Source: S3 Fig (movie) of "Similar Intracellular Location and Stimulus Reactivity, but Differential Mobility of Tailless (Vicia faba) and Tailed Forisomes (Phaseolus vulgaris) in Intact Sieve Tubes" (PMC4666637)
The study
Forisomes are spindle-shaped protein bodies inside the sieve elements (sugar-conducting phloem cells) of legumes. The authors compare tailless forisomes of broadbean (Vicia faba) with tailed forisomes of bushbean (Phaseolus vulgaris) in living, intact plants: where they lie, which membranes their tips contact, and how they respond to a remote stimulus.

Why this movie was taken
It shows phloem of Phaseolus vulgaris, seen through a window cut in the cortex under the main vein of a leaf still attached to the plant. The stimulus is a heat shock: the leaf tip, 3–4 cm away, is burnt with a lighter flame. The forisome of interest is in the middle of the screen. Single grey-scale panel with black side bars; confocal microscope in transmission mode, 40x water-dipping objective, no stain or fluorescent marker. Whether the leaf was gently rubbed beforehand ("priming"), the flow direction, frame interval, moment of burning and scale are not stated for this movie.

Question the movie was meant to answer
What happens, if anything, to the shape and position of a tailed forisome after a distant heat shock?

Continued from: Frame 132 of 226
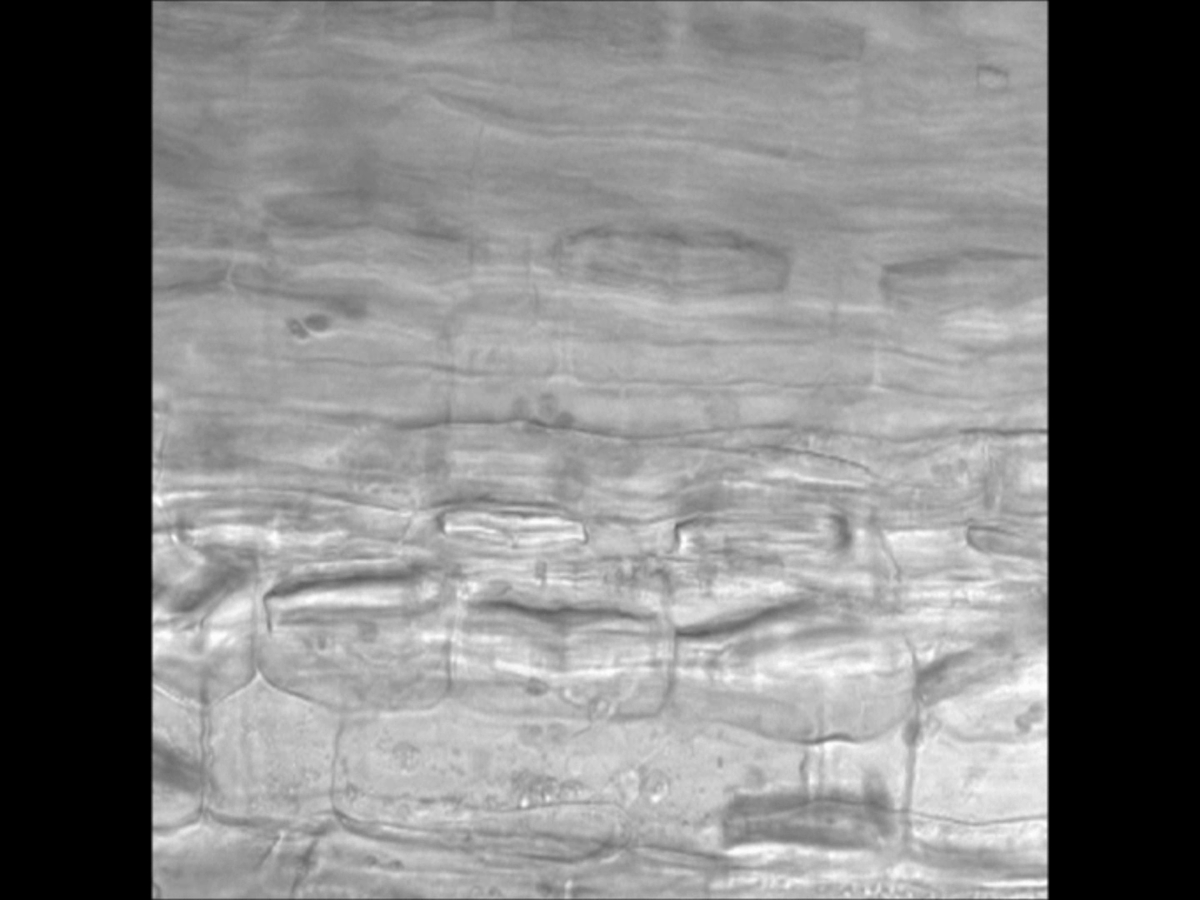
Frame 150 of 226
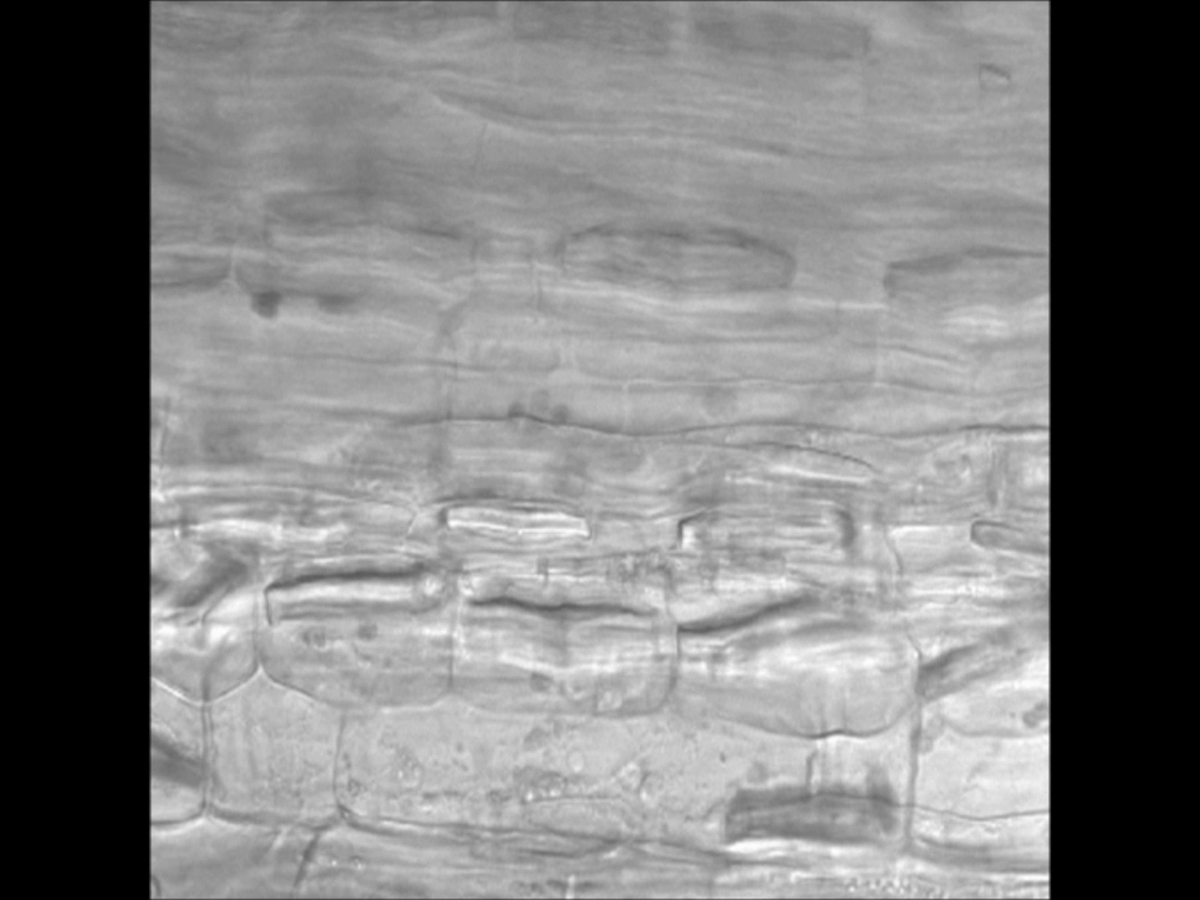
The living cells beside the sieve tubes are probably moving their organelles, while the forisome candidate shows no response. In a narrow cell well away from the crystals, a pair of dark granules lies side by side at first, then one above the other. They end up further along the cell and nearer its side wall, having moved in both steps of this interval. Their course is opposite to the forisome's earlier travel, so bulk displacement of the whole tissue does not link the two. Walls and crystals shift far less, and against the granules along the vein, so tissue movement does not account for it. Streaming is the likeliest cause; organelles at different depths coming into focus could mimic part of it. If it is streaming, this cell is still active, but that says nothing about a heat signal.

The candidate's thin curved edge and bright band keep their length, spacing and place relative to the crystals, with no shortening, thickening or further transport. Refocusing accompanies both steps, so a subtle protein change could be missed. Clustered bodies in the wide parenchyma also rearrange, but there I cannot separate streaming from the new depth.

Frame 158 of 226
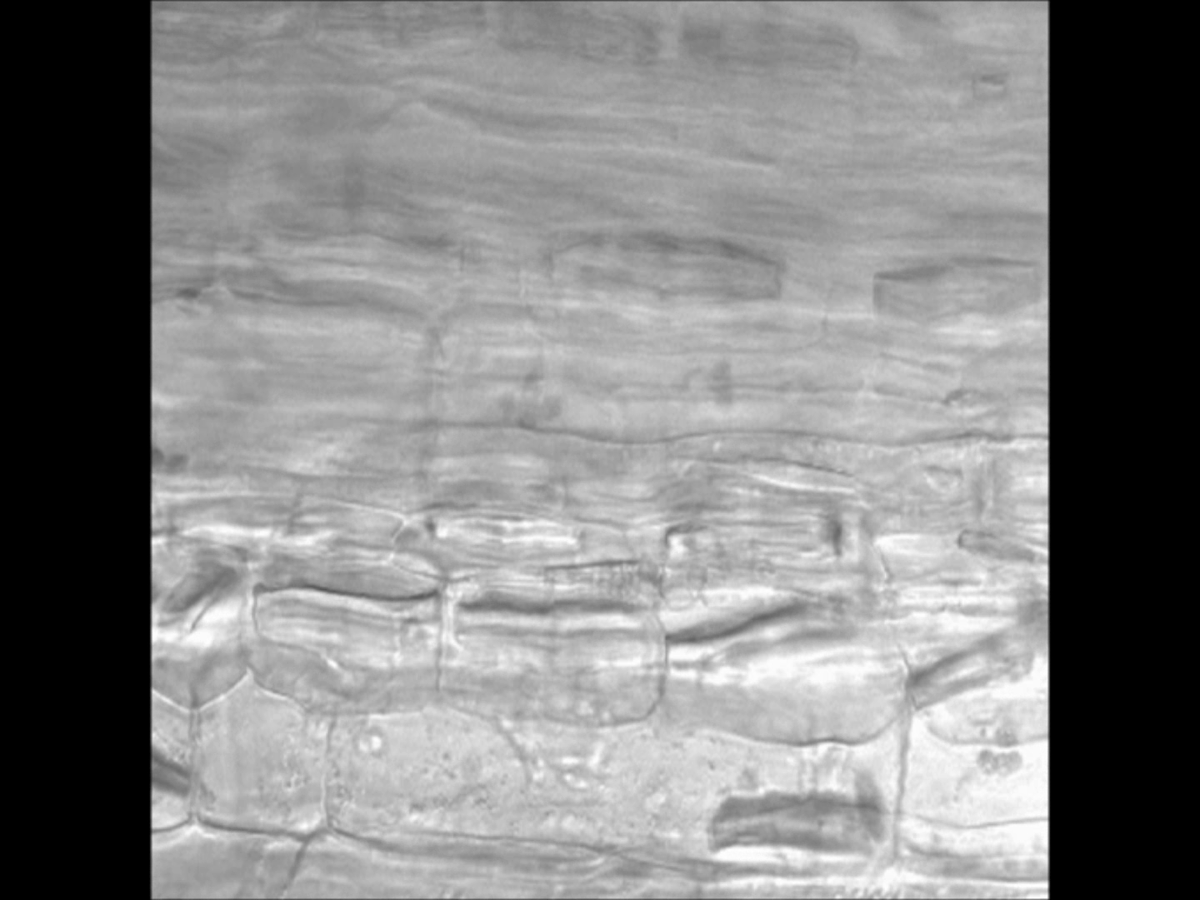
The forisome candidate remains condensed and in place. The tissue shifts slightly along and across the vein and a new depth comes into focus. The candidate's thin upper edge and bright lower band move with the nearby crystals, and together they now outline a slender, tapered body more clearly than before. A calcium-driven switch should have made it shorter, thicker and fainter, so the softer outline in earlier notes was probably optical rather than early dispersal. I still see no definite tail, and nothing shows whether the heat signal has reached this cell.

The narrow cell with the dark granules probably keeps streaming: a dark granule now lies much further along its side wall, in the same direction as before and well beyond the tissue shift, though I cannot prove it is the same one.

In the wide parenchyma, curved threads, probably cytoplasmic strands crossing the vacuole, and a clear round vesicle come into view, while the clustered bodies seen before disappear. A granule cluster beside the crystal cells seems to move further than the walls, but it also appears across a wall outline, so organelles at another depth explain that one better.

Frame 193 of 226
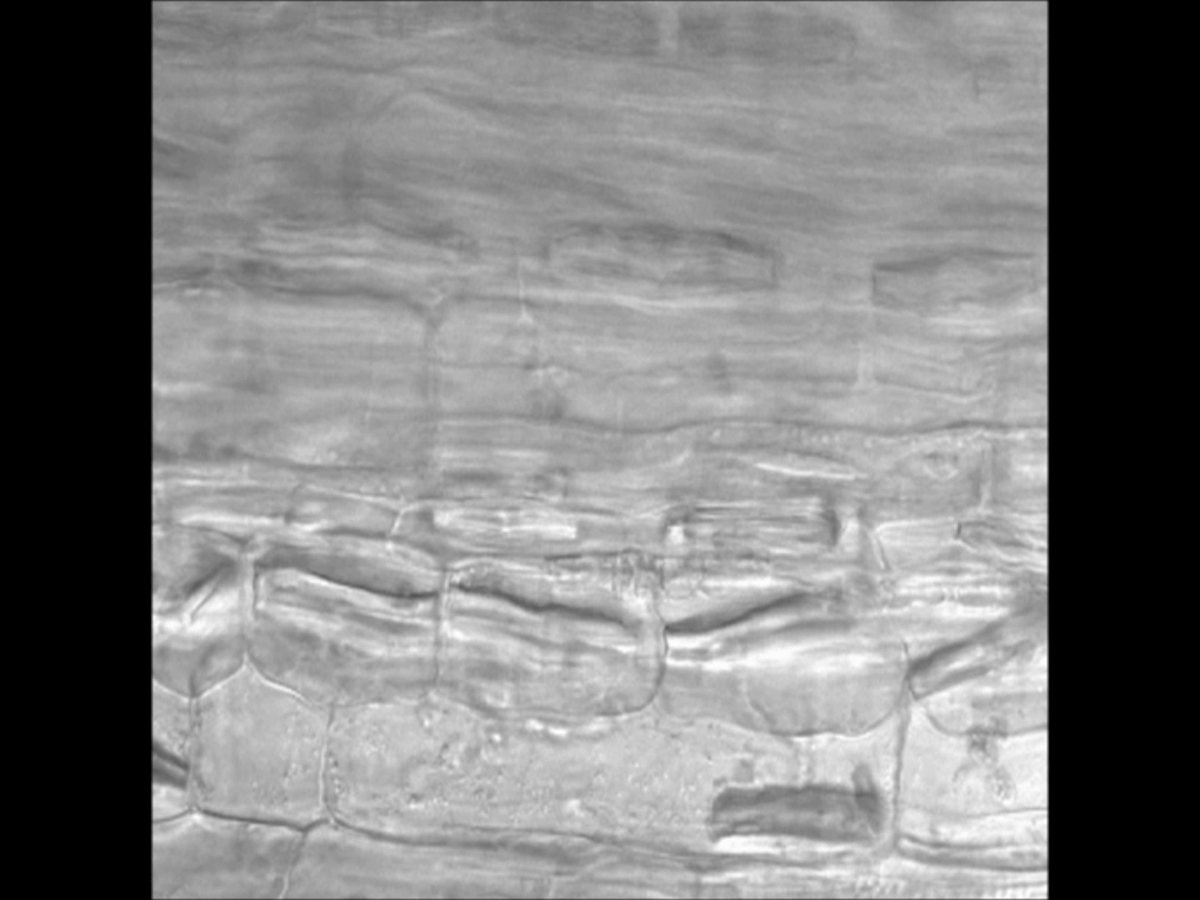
The forisome candidate still shows no calcium-type switch. For most of the interval the tissue makes only small shifts, then it moves slightly across the vein and a clearly new depth comes into focus. The candidate's thin upper edge weakens and it appears as a slim bright spindle. Its visible part is a little shorter but no thicker, and its forward tip stays in nearly the same place relative to the crystals. A dispersing forisome should swell as it shortens, so a new section through a tilted body is likelier. I see no definite tail.

Dark edges of two neighbouring crystals change from nearly level to slanting while their cells keep their outlines, probably because other facets are in focus. The parenchyma's strands and vesicle disappear as granular cytoplasm appears.

Before that last step the strands, the vesicle and even small granules keep nearly the same arrangement through several new images. Organelle movement is therefore very slow here, or these images were taken in quick succession; without a clock I cannot tell which. It follows that the forisome's rest in this stretch may also cover only a short time.

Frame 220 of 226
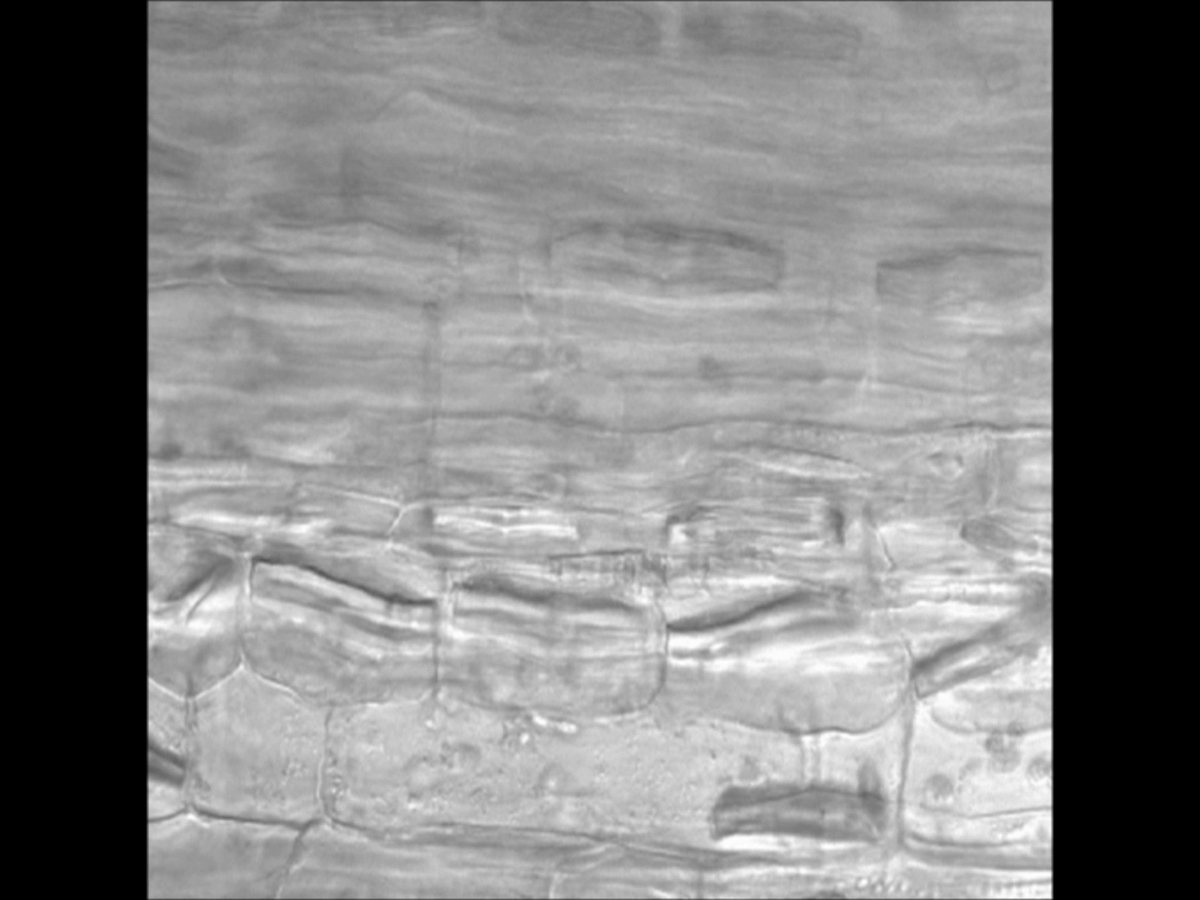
The forisome candidate still shows no calcium-type switch, and it regains an outline I saw earlier. After little change in the first image, the tissue comes into focus at a new depth. The slim bright spindle becomes a slightly longer, tapered body with a thin curved upper edge above a bright band, much as it looked before the previous refocus. Its forward tip keeps nearly the same place relative to the crystals and the cross wall ahead. The body is neither shorter nor measurably thicker, so a different section through the same condensed protein explains the change better than swelling, though a small protein change could be missed. I see no definite tail.

One crystal's slanting dark edge returns to nearly level in the same step, which supports refocusing.

In the wide parenchyma cell beyond the crystals, a diffuse granular cluster gives way to several rounded bodies, probably plastids. They change little in the following image, and they appeared with the new depth, so I cannot infer streaming. Nothing here shows that a heat signal has arrived.

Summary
In living bushbean phloem, sap flows under pressure through sieve elements. A forisome there can be dragged along by the sap or, as other work shows, swell into a plug when calcium enters. The file shows 26 distinct images, each held for eight or nine frames, so order is certain but time is not.

My forisome candidate, a slender refracting body, moves along its file while walls and crystals hardly shift along the vein. It covers about three and a half of its body lengths in three steps (frames 1 to 28). It rests there through six images (frames 28 to 79), then advances about one further body length in two steps (frames 80 and 88). From then on it stays put, about a body length short of the next cross wall. It remains a slender spindle of constant thickness, so sap or a pressure change probably carried it while condensed. Dark granules in a neighbouring cell move the opposite way (frames 132 to 158), probably by streaming.

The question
The movie answers this partly: the candidate changes position but not clearly shape. In no image is it the shorter, thicker body expected of calcium-driven dispersal, and in none is it gone, although fully dispersed forisomes become invisible in light microscopy (PMC7825422). Its contrast does fall by roughly a quarter to a third around frames 62 to 87 and recovers at frame 88. That could be focus, tilt or a weak partial response. A brief dispersal and recovery between images could also be missed.

Whether heat shock caused the movement is not shown, because the burn, frame interval and flow direction are unmarked. Identity rests on shape, on one body being followed through successive positions, and on its movement past fixed walls. The transverse wall it passes spans several files and probably lies at another depth. I saw no definite tail.

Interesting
The body moves in two bouts with a rest between. Remote burning has been proposed to occlude sieve elements upstream and so drop pressure downstream (PMC3871815); a pressure change of that kind could drag a condensed forisome, but this is a guess. A flow tracer and pressure or voltage recording, with the burn marked, would test it.

The final site lies short of the cross wall. A membrane contact, a tail or slack flow could hold the body there. Confidence is low; the fine line in frame 80 lay partly where the body later rested. Labelling SEO protein and membranes could separate these.

The slight fading falls around the second bout of movement. If real, it could mean a partial, reversible calcium response. Confidence is low, because the low contrast in frame 10 also came with a new depth. Calcium imaging with continuous z-stacks would decide.

Angular bodies sit in successive cells beside the sieve tubes, keeping their places while the candidate moves (frames 1 to 220). They are probably calcium oxalate crystals, moderately sure. They might store calcium or deter herbivores; a role in forisome signalling is a guess. Polarised light and acid solubility would test identity.

